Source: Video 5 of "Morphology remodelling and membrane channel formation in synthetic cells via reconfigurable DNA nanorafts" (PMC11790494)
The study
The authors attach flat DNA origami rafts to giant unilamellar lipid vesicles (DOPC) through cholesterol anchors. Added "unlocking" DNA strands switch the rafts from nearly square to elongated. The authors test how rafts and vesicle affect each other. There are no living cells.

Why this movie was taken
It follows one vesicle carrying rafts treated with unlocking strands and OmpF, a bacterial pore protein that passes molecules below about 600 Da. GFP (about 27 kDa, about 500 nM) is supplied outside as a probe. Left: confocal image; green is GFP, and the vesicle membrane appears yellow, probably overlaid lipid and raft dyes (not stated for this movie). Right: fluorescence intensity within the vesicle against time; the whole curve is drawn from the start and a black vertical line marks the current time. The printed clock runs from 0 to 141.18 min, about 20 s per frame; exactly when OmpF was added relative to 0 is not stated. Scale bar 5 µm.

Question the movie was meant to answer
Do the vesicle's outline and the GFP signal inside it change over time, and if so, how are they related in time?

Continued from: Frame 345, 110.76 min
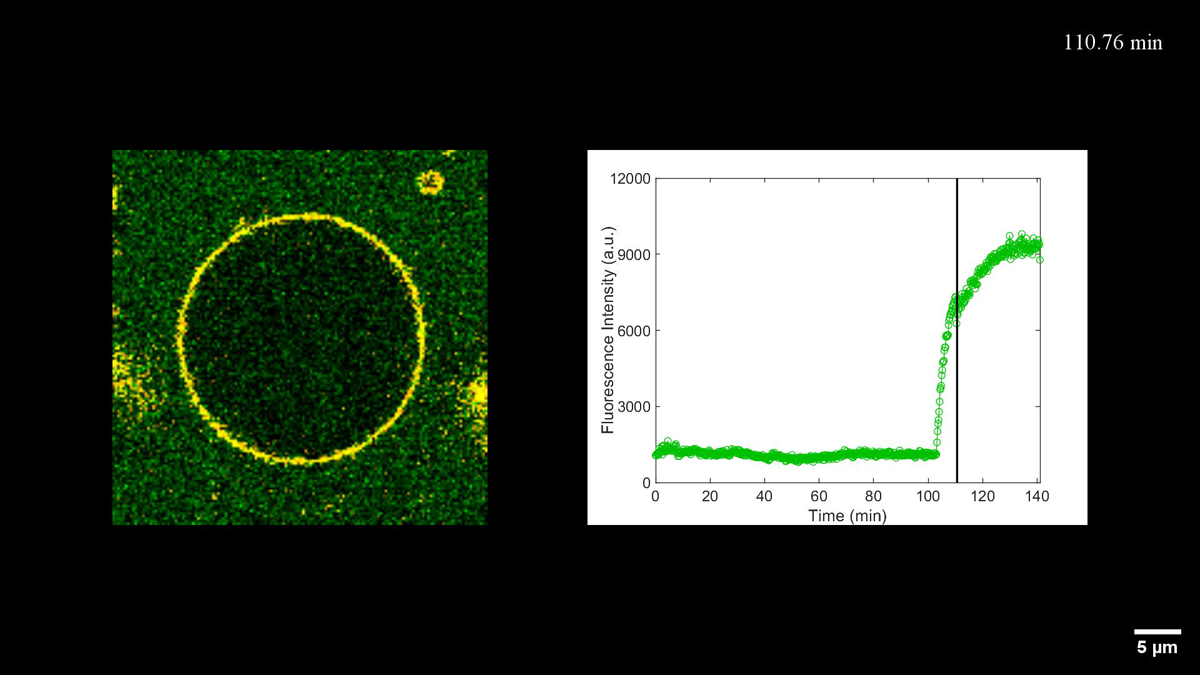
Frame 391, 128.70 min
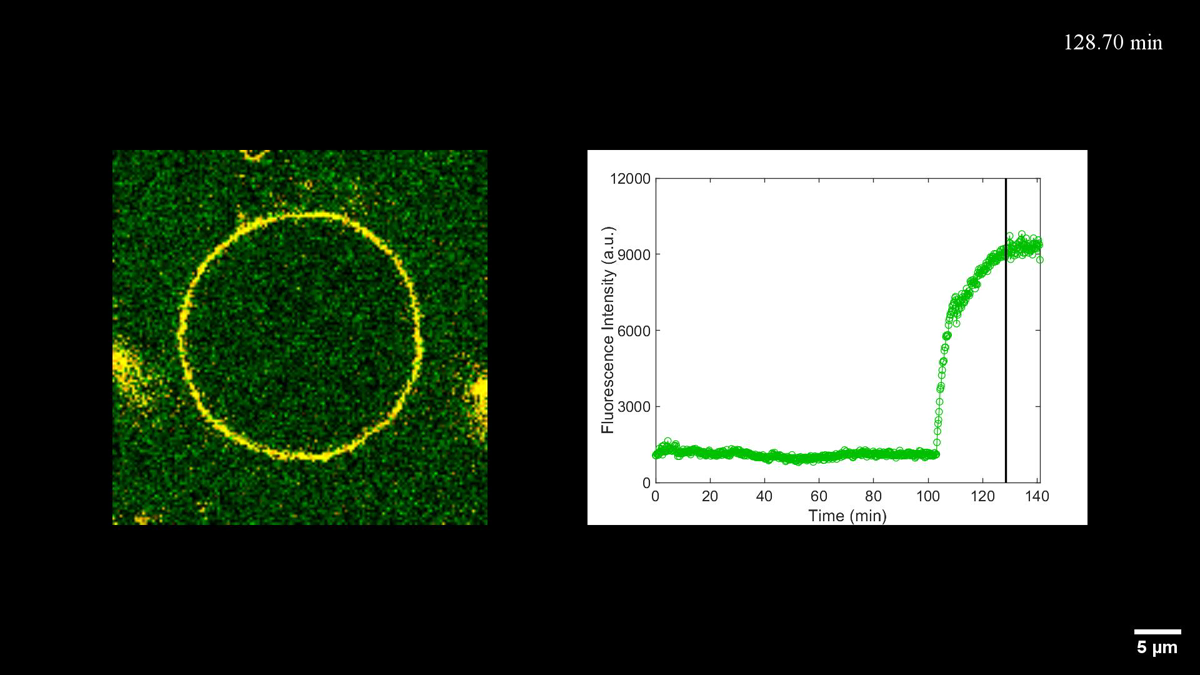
GFP keeps leaking in until the lumen nearly matches the bath, so some openings persist for at least 25 minutes after entry began. The trace climbs from about 6,500-7,000 to just over 9,000 a.u., quickly until about 120 min and then flattening as the concentration difference shrinks. Taking about 9,300 as the final level, the fractional filling rate averages roughly 0.1 per minute and does not clearly fall further. My earlier suggestion of progressive pore closure is therefore weaker: the membrane is somewhat less leaky than at onset, but it probably then stays about equally permeable. Rafts or raft-protein assemblies could be holding pore rims open, though none can be resolved.

The vesicle stays nearly round but is slowly slackening. Its section narrows by about 1-2% while the bath level holds steady, so this need not be a focal change, and the outline's departure from a circle grows gradually by about half, with slight flattening on the lower flank at 128.70 min. Lower tension, with a little volume lost through open pores, would explain both. The deep folds do not return. A small bump on one upper shoulder, present since the refocus at 110.76 min, keeps its place throughout, so it is probably an attached body or fold brought into the section, while other bodies pass without visible fusion.

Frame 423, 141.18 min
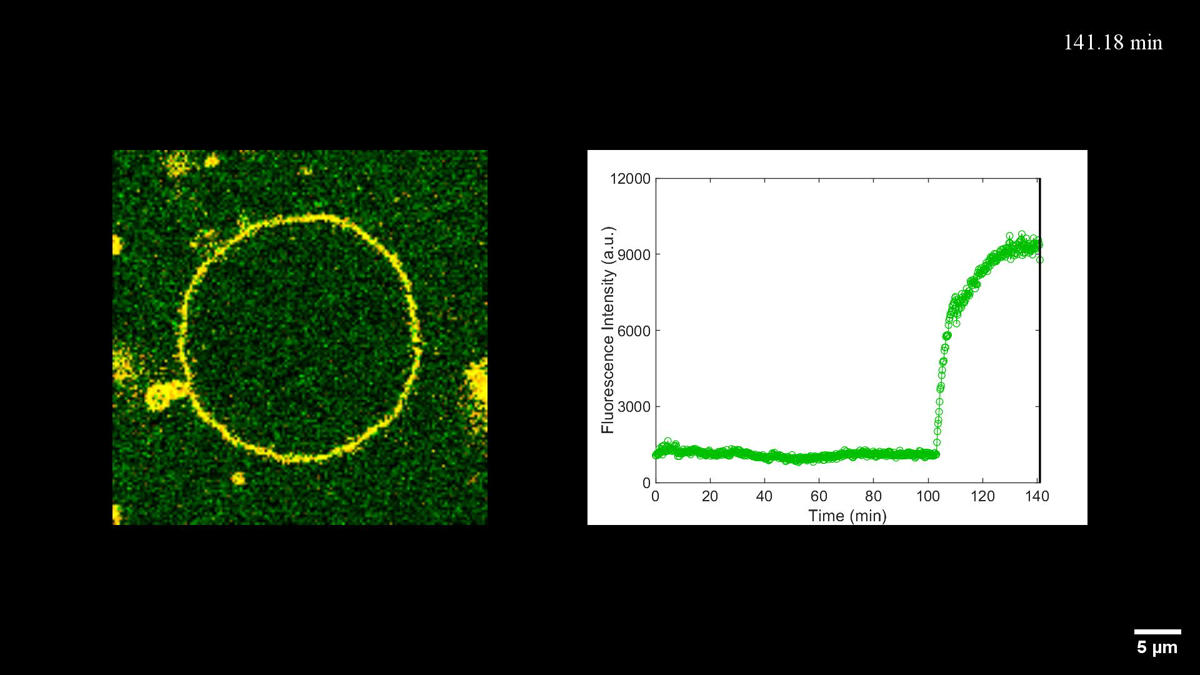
Net GFP entry has nearly stopped. After a small further rise, the trace levels off by about 130 min and then scatters around 9,300 a.u. The lumen now reaches about 95% of the bath's brightness. Near-equilibration across still-open pores is the simplest explanation, since a lumen can look a little darker than its bath for optical reasons; in the paper's companion movie a leaky vesicle also levels off below its bath. Late pore closure would look the same once the lumen is full.

The vesicle stays intact at about 26 to 26.5 µm across, but its outline continues to become less smooth, with shallow flats and blunt corners on several flanks through 141.18 min. These support the lower tension suggested earlier, perhaps because open pores relieved it, though the deep folds do not return. Small vesicles touch the lower flank by 139.23 min without visible fusion, and the bump on the upper shoulder remains.

Over the movie, rounding comes first, then a long sealed period, then an abrupt small shrinkage together with the start of leakage. Tension-assisted opening, sustained by elongated rafts, fits that order, but the movie cannot show that rounding caused the opening.

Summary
The system is a DOPC vesicle whose fluid bilayer carries cholesterol-anchored DNA rafts. Its shape depends on membrane area relative to volume, and GFP reports openings larger than OmpF. At 0 min the membrane is slack and deeply lobed. Large dents relax over minutes, though facets and a local fold persist at 19.89 min. The outline becomes nearly circular by about 45 min and round by about 55 min. The section widens by roughly 3%, but the bath dims in step with it, so most of that gain is probably focal; modest water influx remains possible. The vesicle then stays spherical and sealed for about 50 min, despite contacts with other bodies. At about 103 min GFP begins to enter, in the same 20 s step in which the section abruptly narrows by about 2%. The trace climbs from 1,100 to about 7,000 a.u. by 110 min, then more slowly to about 9,300 by 130 min. The vesicle survives intact, slackening slightly. Sustained openings must have formed, probably many small pores. In the paper's companion movie, refilling continues with elongated rafts and stops when they are switched back, so rafts probably keep the openings open.

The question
Yes, both change, and in a clear order. The vesicle goes from lobed (0.00 min) through faceted (19.89 min) to round (by about 55 min, still round at 77.22 min) while its lumen stays dark. GFP entry begins only at about 103 min, is visible at 103.74 and 104.91 min, and nearly levels off by 130 min, leaving a filled lumen at 141.18 min. No major shape change accompanies entry, only the small, abrupt shrinkage at its start and shallow flats later.

The movie answers the timing clearly for this vesicle. It answers the relationship only partly: rounding precedes entry by tens of minutes, so it is not immediately sufficient, and whether it is needed cannot be told from one vesicle.

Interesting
1. Entry starts within one 20 s step after some 50 min as a sealed sphere, and the vesicle narrows by about 2% in that same step, without the brighter bath or changed neighbours that mark a focal shift. This could mean that tension built up and a pore released it, with about 4% of area relaxed; a vertical move of the vesicle is the main alternative. Timing: sure; shrinkage: fairly sure; cause: low to moderate confidence. Test: compare delays and size steps across many vesicles in z-stacks, with tension set by micropipette and with rafts or OmpF omitted.

2. Entry continues for over 25 min without collapse, somewhat faster at first for a given concentration difference, then at roughly 0.1 per minute, similar to the refilling of the open-channel vesicle in the companion movie. Some pores may close early while others persist. Persistence: fairly sure; closure: low, because the focus shifts near 110 min. Test: add a second dye or larger dextrans after the plateau, with z-stacks and bath normalisation.

3. Shallow flats return and grow slowly after entry, although the deep lobes do not. Pores may have relieved tension while the raft coat no longer holds strong curvature. Moderate confidence in the flats, low in the cause. Test: measure undulations or a tension-sensitive dye through entry, imaging rafts and lipid separately, then apply osmotic deflation or relock the rafts.

